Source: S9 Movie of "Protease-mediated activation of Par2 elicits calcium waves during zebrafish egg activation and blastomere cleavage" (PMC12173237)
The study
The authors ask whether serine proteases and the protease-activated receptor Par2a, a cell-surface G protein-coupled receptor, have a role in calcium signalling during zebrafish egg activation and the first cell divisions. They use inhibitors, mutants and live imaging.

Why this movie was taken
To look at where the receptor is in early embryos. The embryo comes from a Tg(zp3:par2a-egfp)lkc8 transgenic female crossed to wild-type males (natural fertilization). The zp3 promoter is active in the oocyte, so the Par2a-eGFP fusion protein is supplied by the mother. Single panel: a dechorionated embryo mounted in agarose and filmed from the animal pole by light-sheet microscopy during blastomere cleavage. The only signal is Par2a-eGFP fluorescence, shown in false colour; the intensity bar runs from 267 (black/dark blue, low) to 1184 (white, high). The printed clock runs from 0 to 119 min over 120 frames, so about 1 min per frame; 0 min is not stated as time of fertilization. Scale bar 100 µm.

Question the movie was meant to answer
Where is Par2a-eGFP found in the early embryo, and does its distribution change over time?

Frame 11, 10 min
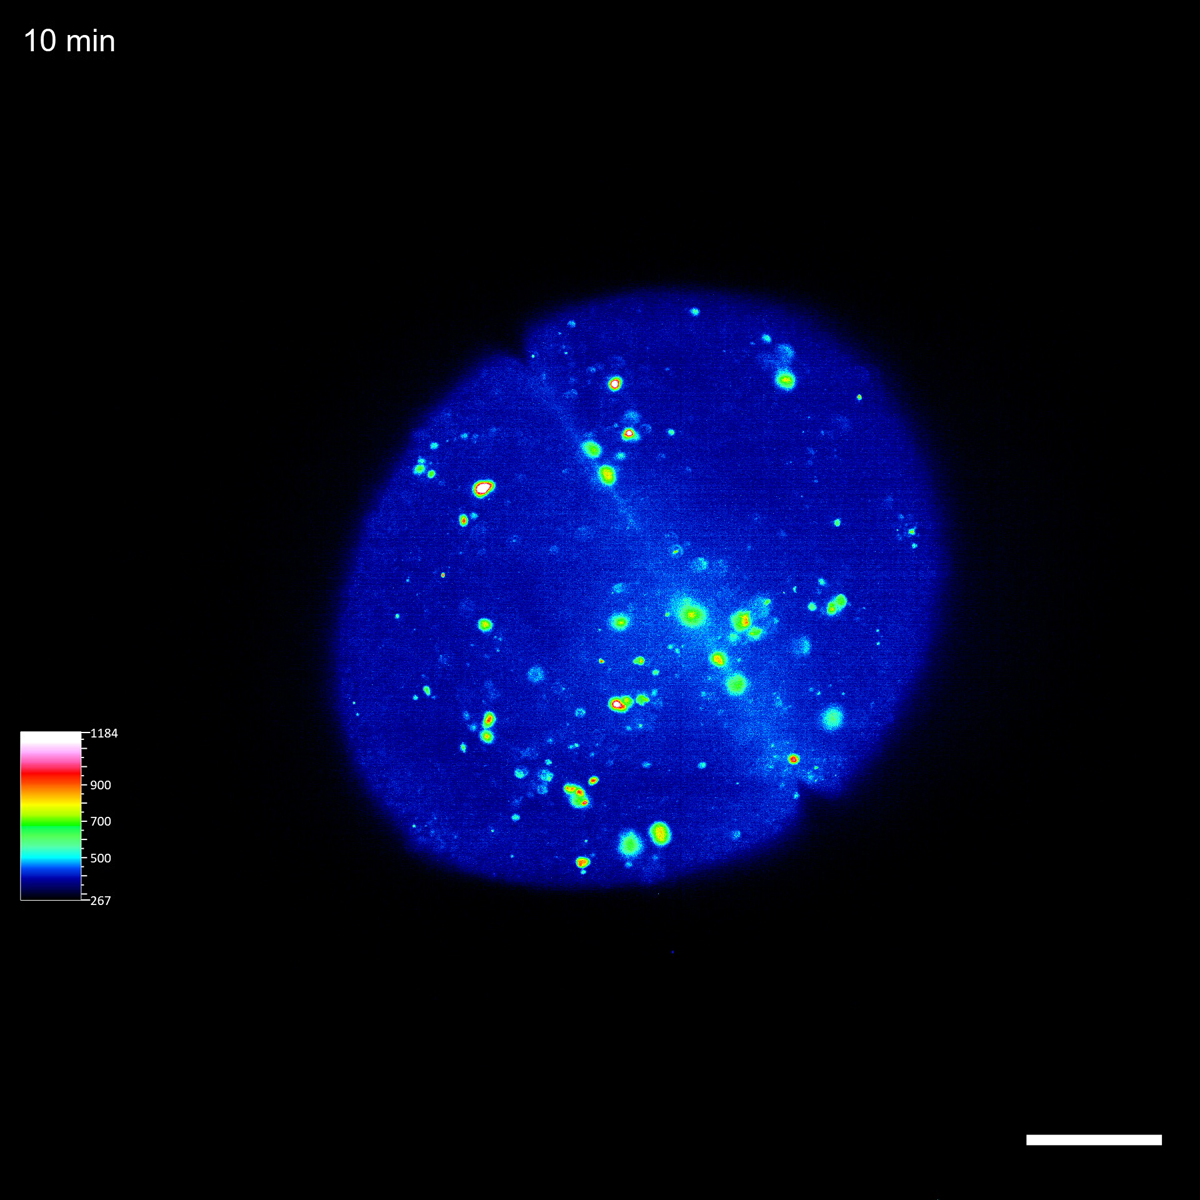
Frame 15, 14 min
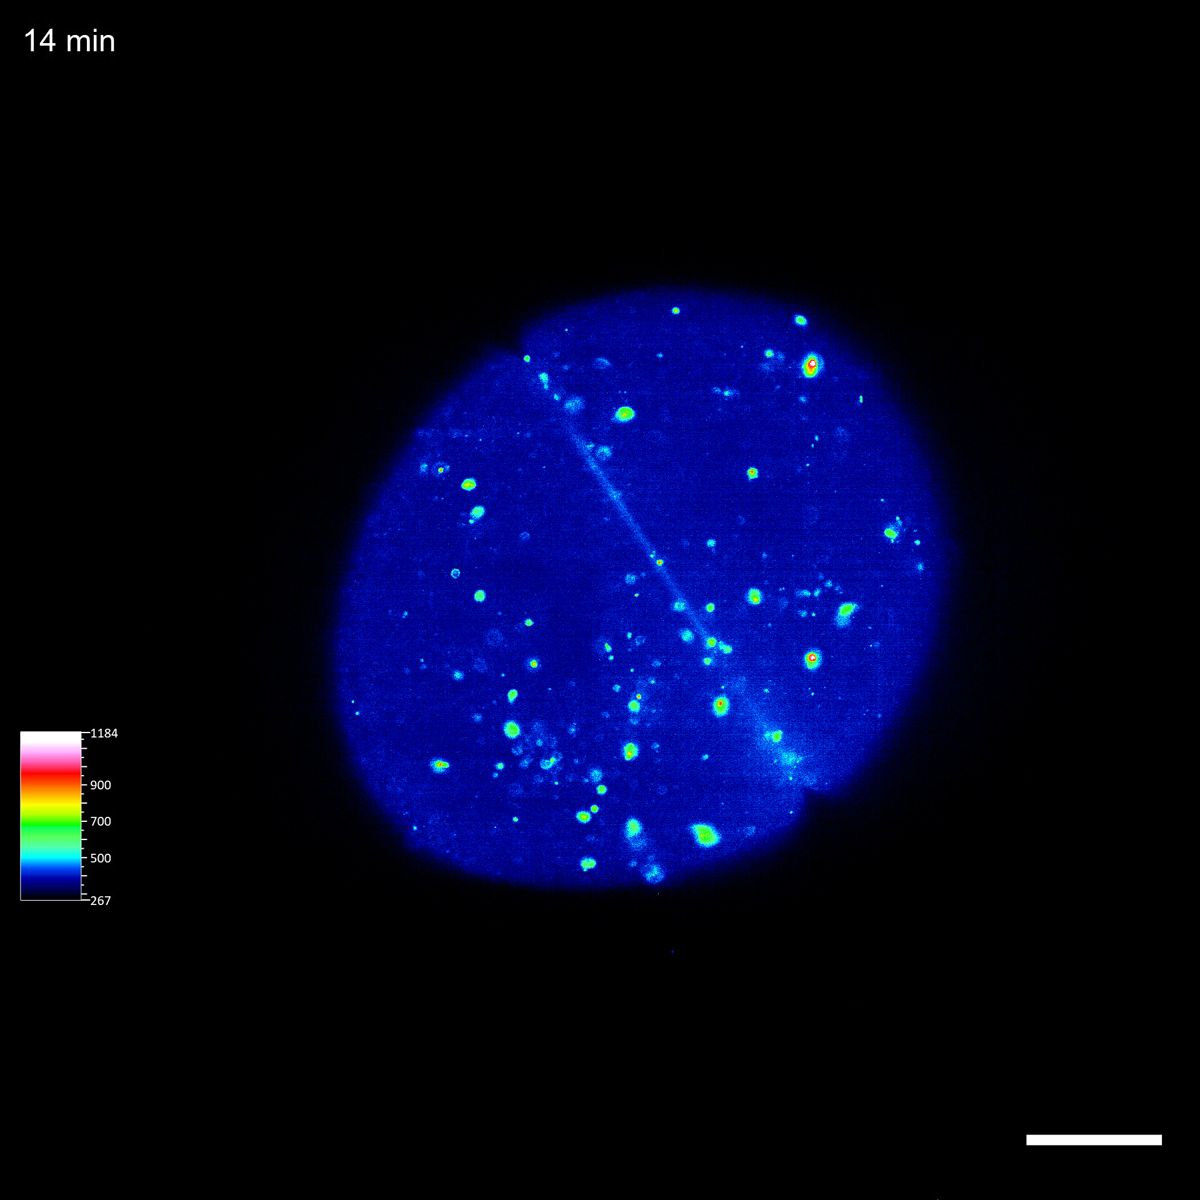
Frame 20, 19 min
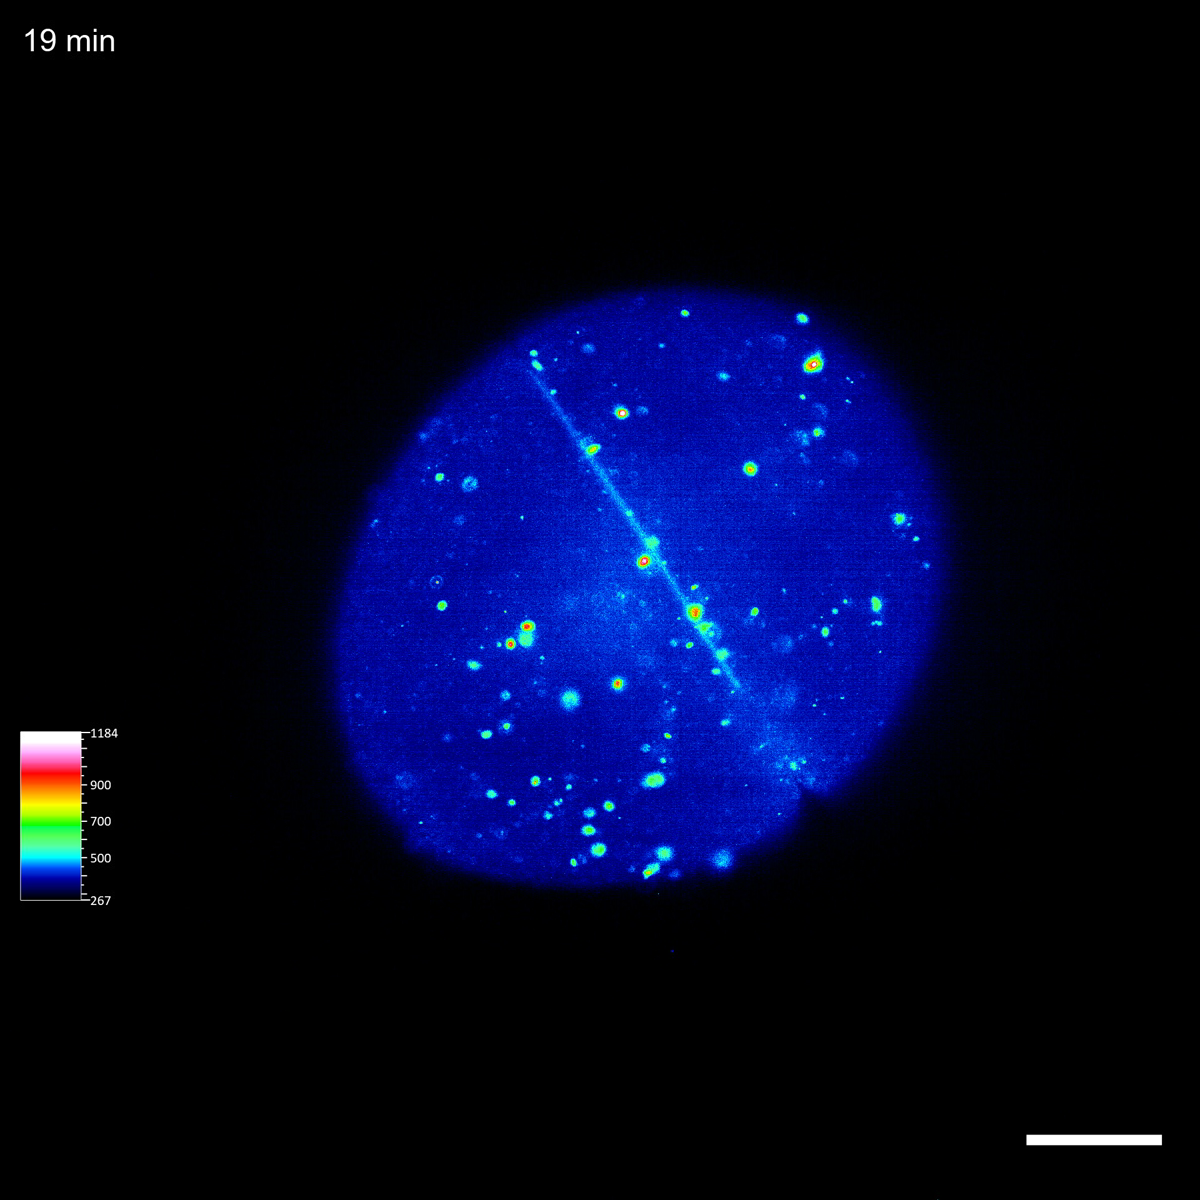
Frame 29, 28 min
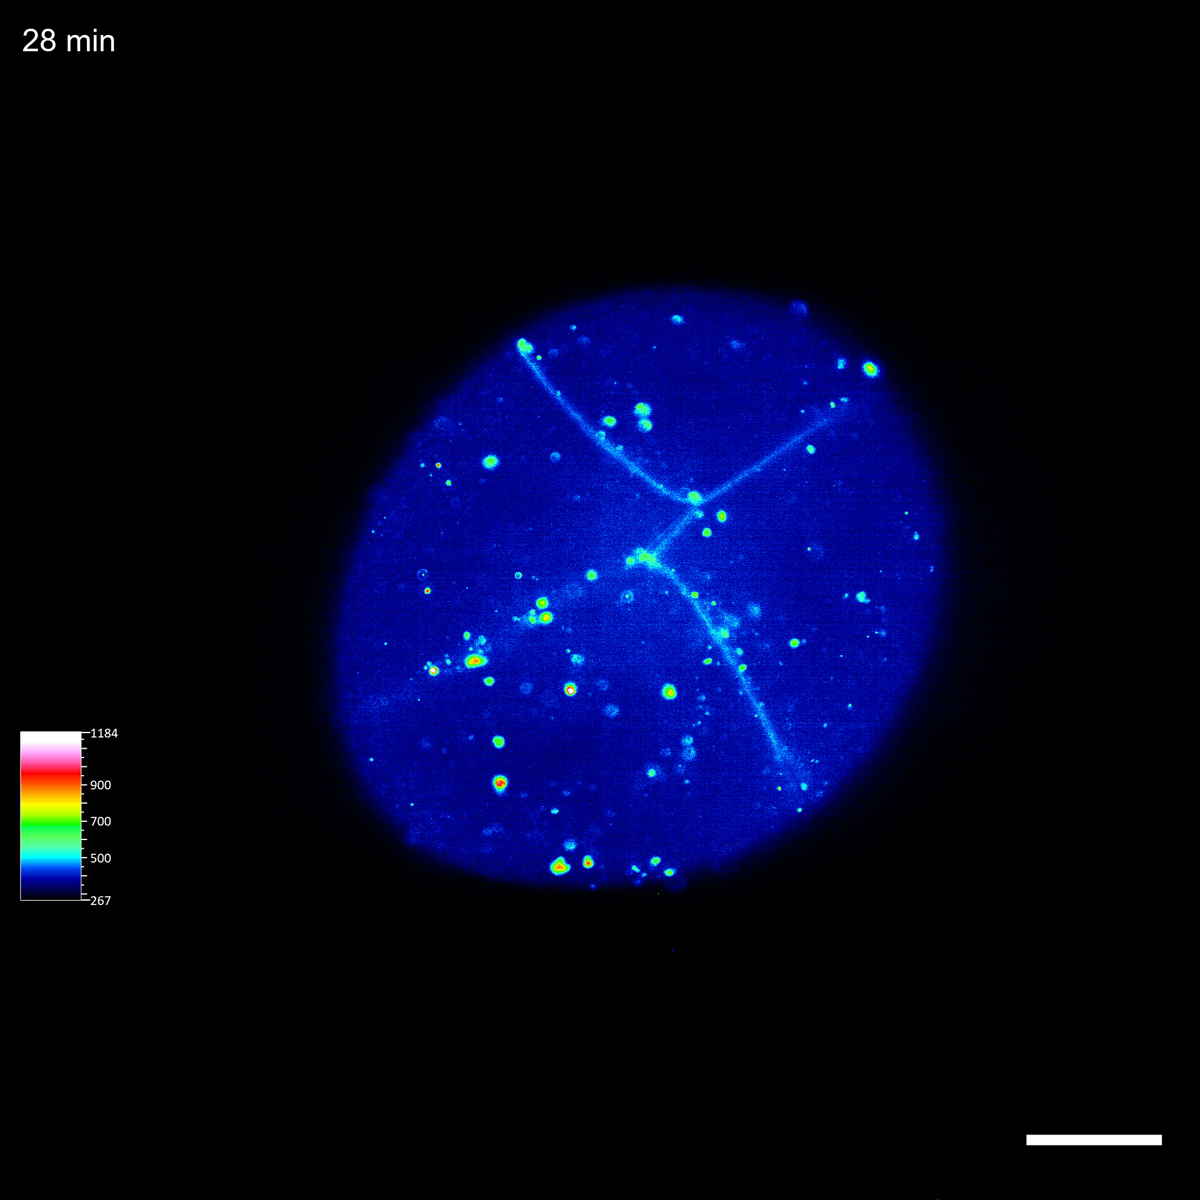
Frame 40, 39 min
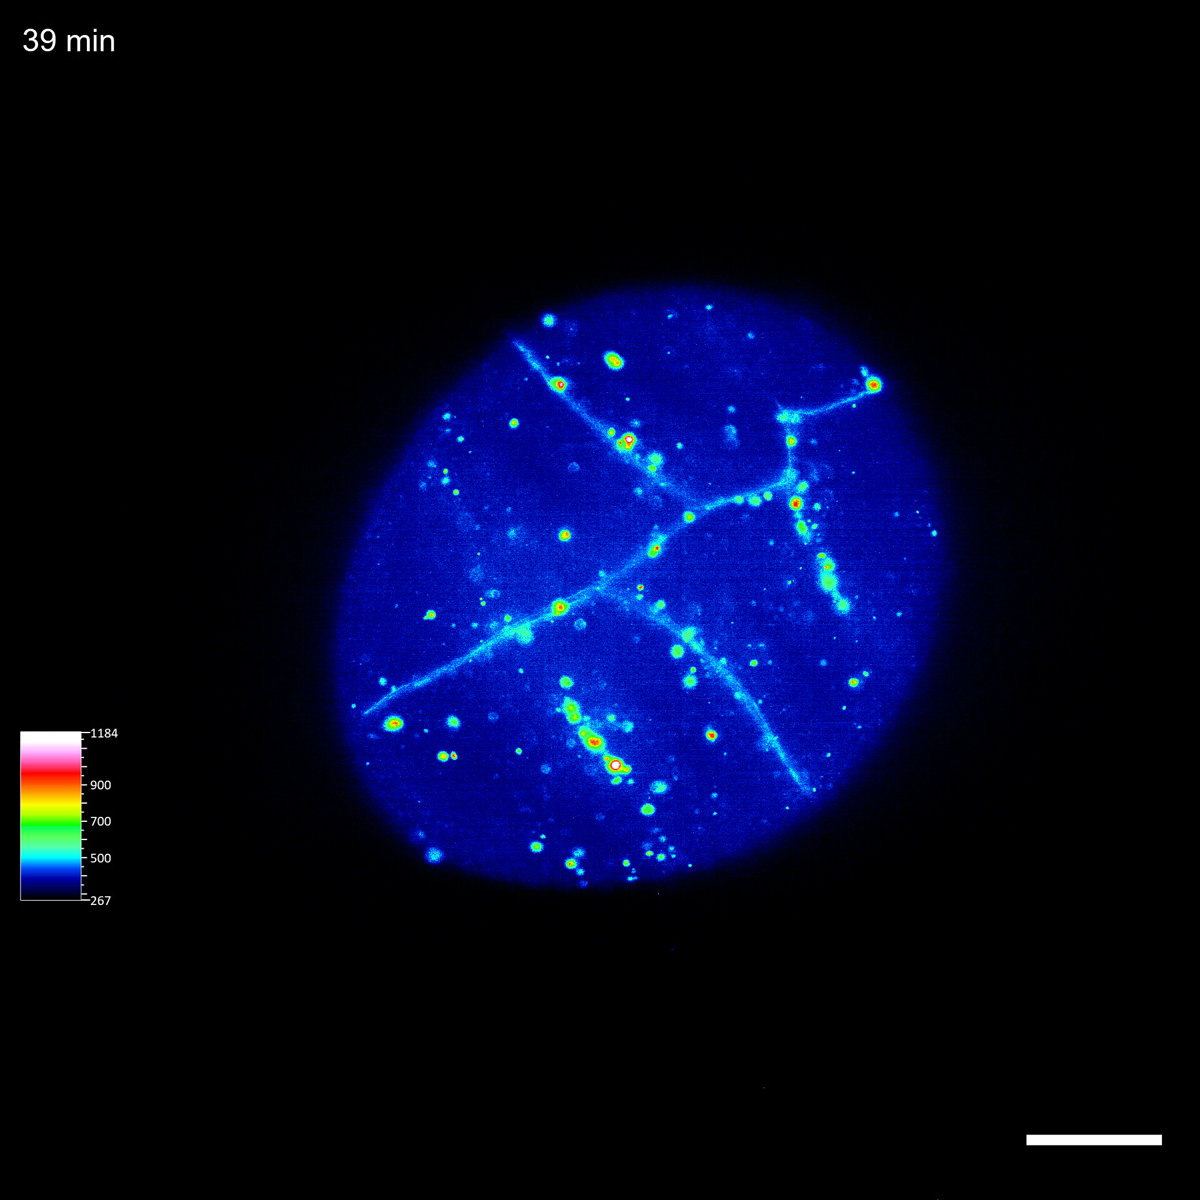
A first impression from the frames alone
New cleavage membranes carry receptor signal while the original outer surface shows no rim. Seen: every division round adds Par2a-eGFP lines between cells, but the free margin never gains a continuous rim, even where septa reach it. Known: furrow membrane in zebrafish embryos is largely added from internal stores and can differ in composition from the egg's original surface. Inference: maternal Par2a may enter new membrane preferentially, which would place a protease sensor facing the intercellular cleft. Doubled membrane and a sloping margin could produce the same contrast.

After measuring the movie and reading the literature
Missing receptor rim does not show receptor absence
In this one zebrafish embryo a tagged receptor lights up the walls between cells but not the outer edge, yet a receptor spread evenly over all membranes could look nearly the same here, so the movie cannot show that the outer surface lacks it.

The test that would settle this, the ratio of Par2a to a uniform membrane marker in unprojected volumes, cannot be run here. The movie shows one embryo with one label.

When a fish egg divides, each new wall between cells is two facing membranes, while the outer surface is a single, older membrane. The first reader saw the tagged receptor on the walls and no rim at the edge, and suggested that it prefers new membrane.

The contrast is real. In 17 of 17 wall segments the signal is above the cytoplasm beside it, by 0.36-0.92 of the cytoplasm's own signal. The margin has no matching peak: median overshoot is between -4% and +3% in 8 of 8 time windows. Early on, 1-4 of 36 sectors exceed 10%; late, 7-14 do. By eye many of these are branched cell-cell lines near the edge, so the statement should be limited to 'no continuous rim'.

The interpretation cannot be decided. A rim is one membrane placed where cytoplasm is already fading, over 16-45 µm. A sharp, upright wall with equal receptor everywhere would show only a 1-12% rim, and a broad edge 0-3%. I also added synthetic rims to the real frames. At the silhouette, with equal density, the median stayed between -2% and +9%, and 1-17 of 36 sectors passed 10%. Walls themselves lose contrast in the last 7.5 µm at 7 of 8 ends. The missing rim is therefore weak evidence about the surface.

Some results go the other way. A synthetic rim 6 µm inside the edge and as sharp as a wall was detected in 7 to 35 of 36 sectors, depending on contrast. If the real surface is imaged like that, a receptor-poor surface becomes likelier. Fourfold more receptor outside would mostly have been seen on injection, though not in some dome projections. Zero surface signal fits the data as well as equal density.

The paper reports furrow and cell-membrane signal, makes no surface comparison, and says the fusion did not rescue mutants. A zebrafish paper already states that local exocytosis has been suggested to build the new septum; nothing here tests whether this receptor travels that way.

Conclusion: seen, a wall/edge contrast in one embryo; untested, its cause. Geometry is sufficient (about 75%), selective delivery remains possible (about 12%). Low score.

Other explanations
1. Preferential delivery to new furrow membrane, old surface poor (about 15%). For: septa bright in 17 of 17 segments, vesicles cluster along septa, and a sharp rim 6 µm inside would have been seen. Against: a rim at the silhouette at equal density mostly escapes detection. No test of delivery was possible.

2. Surface receptor removed by internalisation after cleavage at egg activation (under 5%). For: many intracellular puncta; PAR2 internalises after cleavage in other cells (abstract only). Against: nothing in this movie shows the surface before activation.

3. Light loss or defocus at the margin (likely contributor to the main explanation). For: septum contrast falls to 11-60 units in the last 7.5 µm at 7 of 8 ends, and the edge is 16-45 µm wide. Against: 7.5-15 µm inside, septa are still bright.

4. Colour scale or clipping (unlikely). Cytoplasm and septum medians lie between the scale limits, but signal below 267 is hidden.

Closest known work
Nearest opened: PMC12173237 (source): same movie and same furrow/cell-membrane label. Left as new: only the measured lack of a rim, which does not discriminate.

PMC2686166 (opened at passages): zebrafish; states that localised exocytosis has been suggested to help form the new membrane septum, and shows beta-catenin at mature furrows of 8-cell embryos. Same stage and the same idea of a furrow-specific membrane; different protein, an adhesion component, and no receptor.

PMC9688842 (opened at passages): light-sheet movies of a membrane voltage reporter in cleaving zebrafish, signal local to furrows. Same view; read as voltage, not protein amount, and no surface ratio in those passages.

PMC10445802 (abstract opening only): recycling route feeding Drosophila furrows. PMC3800127 (abstract opening only): partly polarised superficial Xenopus blastomeres. Searches 16-18, 21, 22, 25-27 found no open paper comparing Par2 on new and old egg membrane.

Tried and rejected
Mean-projection models gave edges 31-108 µm wide, mostly too broad, and a dim margin. The first dome run crashed part-way and was redone. A first injection run returned no output and was redone. Defocus as the only cause was not accepted because septa are bright 7.5-15 µm inside, but it cannot be excluded in the last 7.5 µm. Late near-margin lines as an outer rim: rejected by eye only. Double lines as clean single membranes: not relied on, since a tilted wall can look double.

